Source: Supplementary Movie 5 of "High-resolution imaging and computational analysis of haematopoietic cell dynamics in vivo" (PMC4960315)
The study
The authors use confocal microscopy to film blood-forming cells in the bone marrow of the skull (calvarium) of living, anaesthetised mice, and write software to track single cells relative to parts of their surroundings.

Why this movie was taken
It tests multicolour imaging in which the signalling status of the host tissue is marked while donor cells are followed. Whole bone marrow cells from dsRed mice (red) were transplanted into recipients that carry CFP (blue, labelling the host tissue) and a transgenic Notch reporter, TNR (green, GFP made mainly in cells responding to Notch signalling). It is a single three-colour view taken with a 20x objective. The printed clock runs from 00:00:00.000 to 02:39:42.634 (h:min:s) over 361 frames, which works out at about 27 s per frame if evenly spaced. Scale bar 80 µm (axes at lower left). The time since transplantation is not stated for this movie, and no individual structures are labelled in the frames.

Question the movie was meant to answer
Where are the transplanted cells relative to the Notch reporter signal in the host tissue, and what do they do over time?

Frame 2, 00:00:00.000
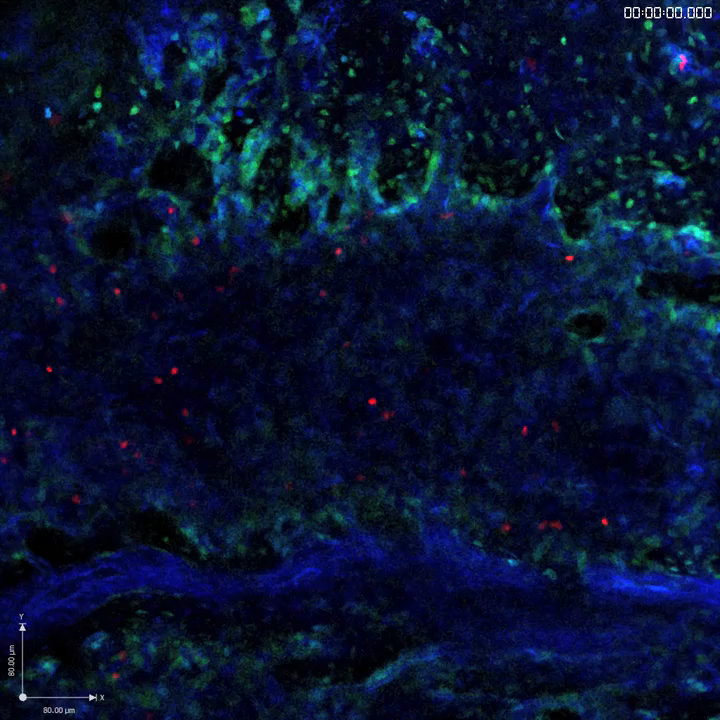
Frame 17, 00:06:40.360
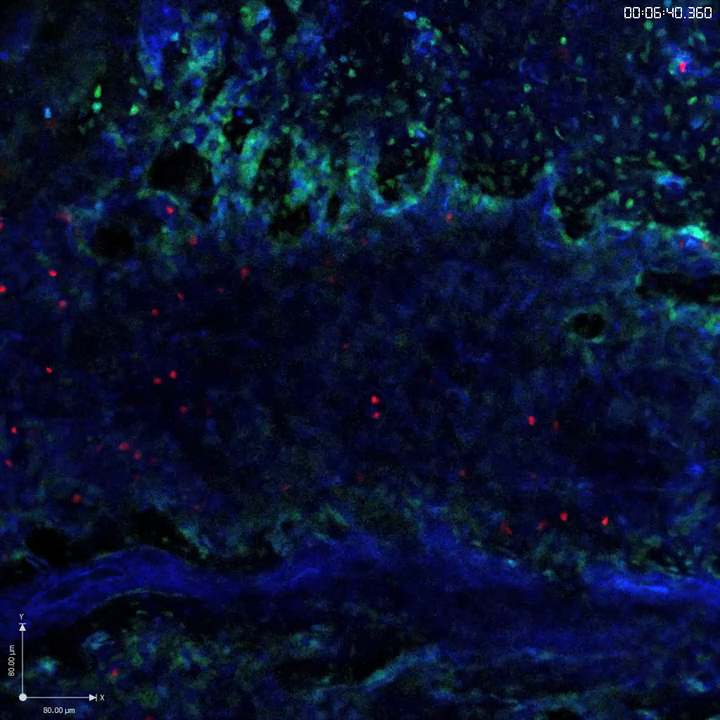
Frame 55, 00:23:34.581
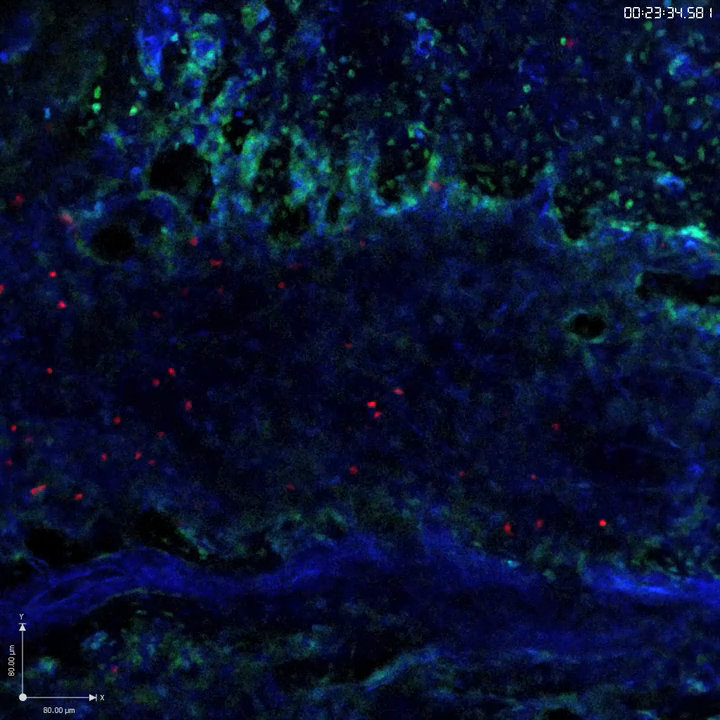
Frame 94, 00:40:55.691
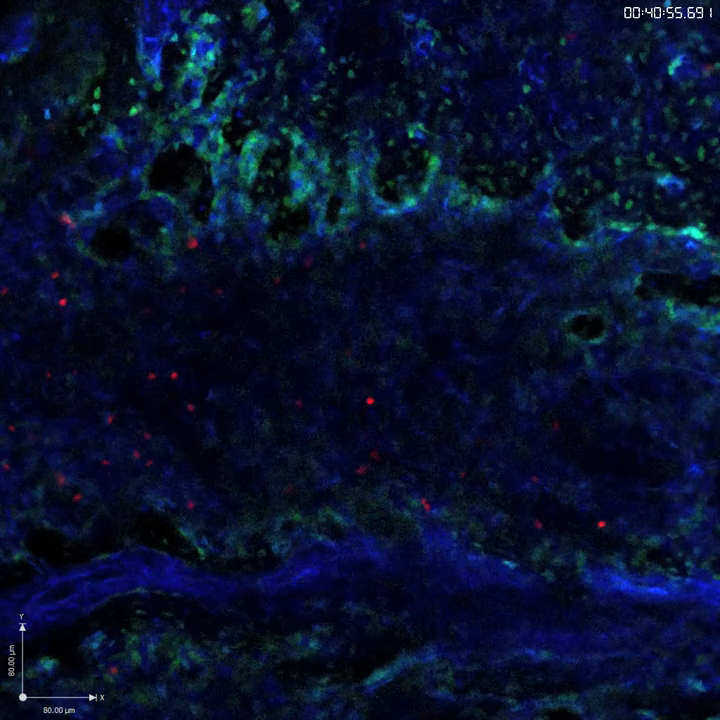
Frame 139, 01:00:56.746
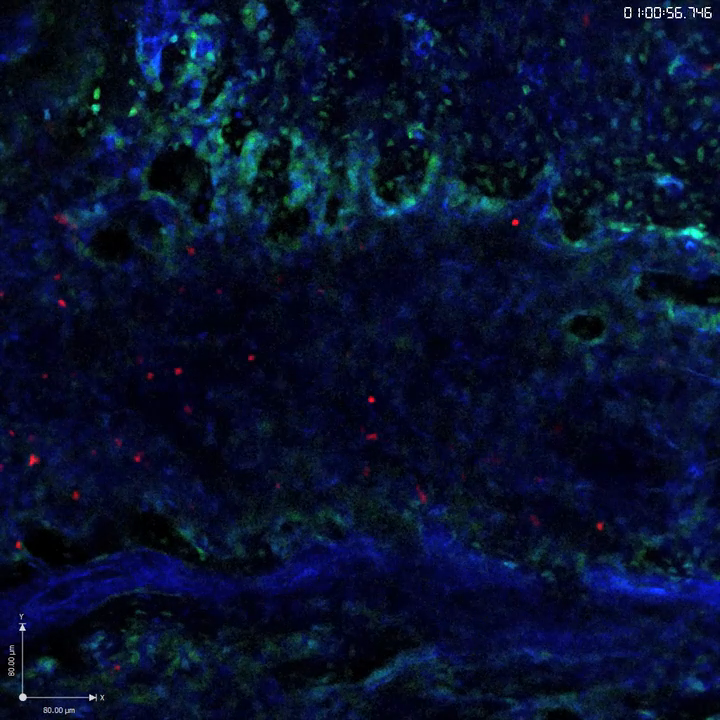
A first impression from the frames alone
One hidden route appears to carry both slow crawlers and donors moving at flow-like speed. Seen, as recorded in the notes: a donor approaches the central pair at about 10 µm/min from about 00:15. A donor, probably the same one, continues on the far side and later pauses and creeps. Compact donor signals also step along much the same line, about 230 µm in under a minute near 00:28 and about 480 µm in under three minutes at 00:44-00:47, and again near 01:03. Established: leukocytes can crawl on the wall of a vessel while others flow in its lumen. Inference: the line is a sinusoid that neither CFP nor TNR outlines, so the donors themselves reveal it. A speed range this wide on one line would be hard to explain by interstitial migration. Linking cells over 27 s gaps is the weak point.

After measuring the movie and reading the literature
Fast and slow donor cells share a path
In one movie of living skull marrow, transplanted cells that jump up to about 200 micrometres between frames, and one cell creeping at about 9 micrometres a minute, follow roughly the same route in the same direction, most likely a blood vessel, though no vessel dye was used to prove it.

What could not be tested comes first. This movie has no vessel dye, no depth and only one frame per 27 s, so whether the fast and slow donors share one vessel cannot be settled. What can be seen is a corridor used at two very different rates.

The slow donor, a single cell, is clear. It moves leftward at about 9 µm/min toward an anchored donor, passes beside it near frame 62, pauses for about 9 minutes and continues at 8 µm/min. Its identity across the anchored pair is inferred.

The fast signals are real: compact, absent in neighbouring frames and not explained by drift or repeated frames. Three passages (frames 64-67, 102-108 and 145-147) step leftward in order over about 250, 490 and 250 µm. Because those were linked by hand, I grouped transients by time alone and retested. In the corridor, 14 of 31 lie within 15 px of another event, against 4.6 expected (p=0.0025). Six of 7 multi-frame events go left there, which alone is not significant; in the whole field it is 15 of 17.

Donors therefore travel repeatedly along a shared, directed route. Hand-linked steps of 3-7.6 µm/s are near the paper's plotted vessel speed and far above its tissue speed. The right end crosses a gap poor in CFP and TNR that looks like lumen; farther left no lumen is visible. Long, wide dye-filled vessels run through equivalent marrow in the paper's Supplementary Fig. 2. A sinusoid is the likeliest reading. The route is not unique, since the upper marrow edge shows the same clustering and direction.

That the crawler uses this same vessel is the weak part. Right of the anchored cell its path and the fast signals agree within 15 px; left of it they run 20-28 µm apart. Seven of 13 transients lie near its path (p=0.013), but 7 of 30 in a taller box is no more than chance allows (p=0.12). A wide vessel would explain this; so would a cell crawling outside the wall. Stop-and-go rolling is suggested by a stall in frames 104-105 and by round spots, but remains inference.

The paper shows this movie only as a still in Fig. 2c. It reports endothelial rolling and fast vessel transit elsewhere (Fig. 1d; Fig. 3f). PMC5343427 describes slowly flowing and wall-migrating cells in calvarial vessels. This is therefore an unreported instance of known behaviour. Its practical use is a caution: such transit should not be scored as migration through Notch-poor marrow.

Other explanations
1. Two structures overlapping in projection or side by side (vessel for fast donors, perivascular or interstitial track for the crawler), about 40%. For: 20-28 µm separation left of the pair and a weak path match. Against: 5 transients within 15 px on the right and shared direction. Not excluded.

2. Different flowing cells, each caught once and falsely linked, about 20% for the linkage; the vessel reading would survive. For: 3 bright spots in frame 147 cannot all be one cell, and event 209-212 mixes positions. Against: 3 ordered passages, one with a spot held at (587,466) in frames 104-105.

3. Purely interstitial migration, under 5% for the fast signals (over 180 µm/min if linked). For the crawler alone (9 µm/min) it remains possible.

4. Noise, drift or repeated frames, under 3%.

5. A field-wide leftward bias rather than one special route: supported. The upper band (7 of 8 events left) and lower-left (2 of 2) behave alike, so this route is one of several.

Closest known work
Nearest opened: PMC5343427 (passages). Same: mouse calvarial marrow, large vessels with "slowly flowing or migrating cells", and cells migrating along vessel walls. Differs: two-photon imaging; the passages read do not infer a vessel from donor passages.

PMC4960315 (source, opened): rolling/crawling and fast vessel transit in other movies.

PMC9346000 (passages): neonatal tibia; HSCs in vessels moving much slower than sinusoidal flow. Differs in bone, age and speed.

PMC5735140 (passages): marrow B-cell motility, no matching report in what was read.

Mazo 1998 on progenitor rolling in marrow microvessels: known from reference lists only; not available to open.

What is left as new: this one unlabelled route with 1 crawler and about 3 fast passages, and the use of donor passages to mark flow direction. The behaviours are not new.

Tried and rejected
- Drift and repeated frames: do not explain the signals.
- A dark lumen along the whole line: not found; only at the right-hand gap.
- A single line for crawler and fast cells: weak, p=0.013, 0.044 or 0.12 by null chosen.
- Hand-chosen passages (median 11 px against 34 px): circular, so replaced by time-only events, which gave a weaker but still positive result.
- Upper band shows the same clustering (13 of 32 within 15 px, p=0.008); lower-left is borderline (7 of 9, p=0.03; median distance p=0.10). The corridor is therefore not unique.
- Movie controls uninformative. Movie 2's automatic track began on a wrong pick, so no speed is claimed from it.
- Limited literature searches found no donor passages used to map an unlabelled marrow vessel.

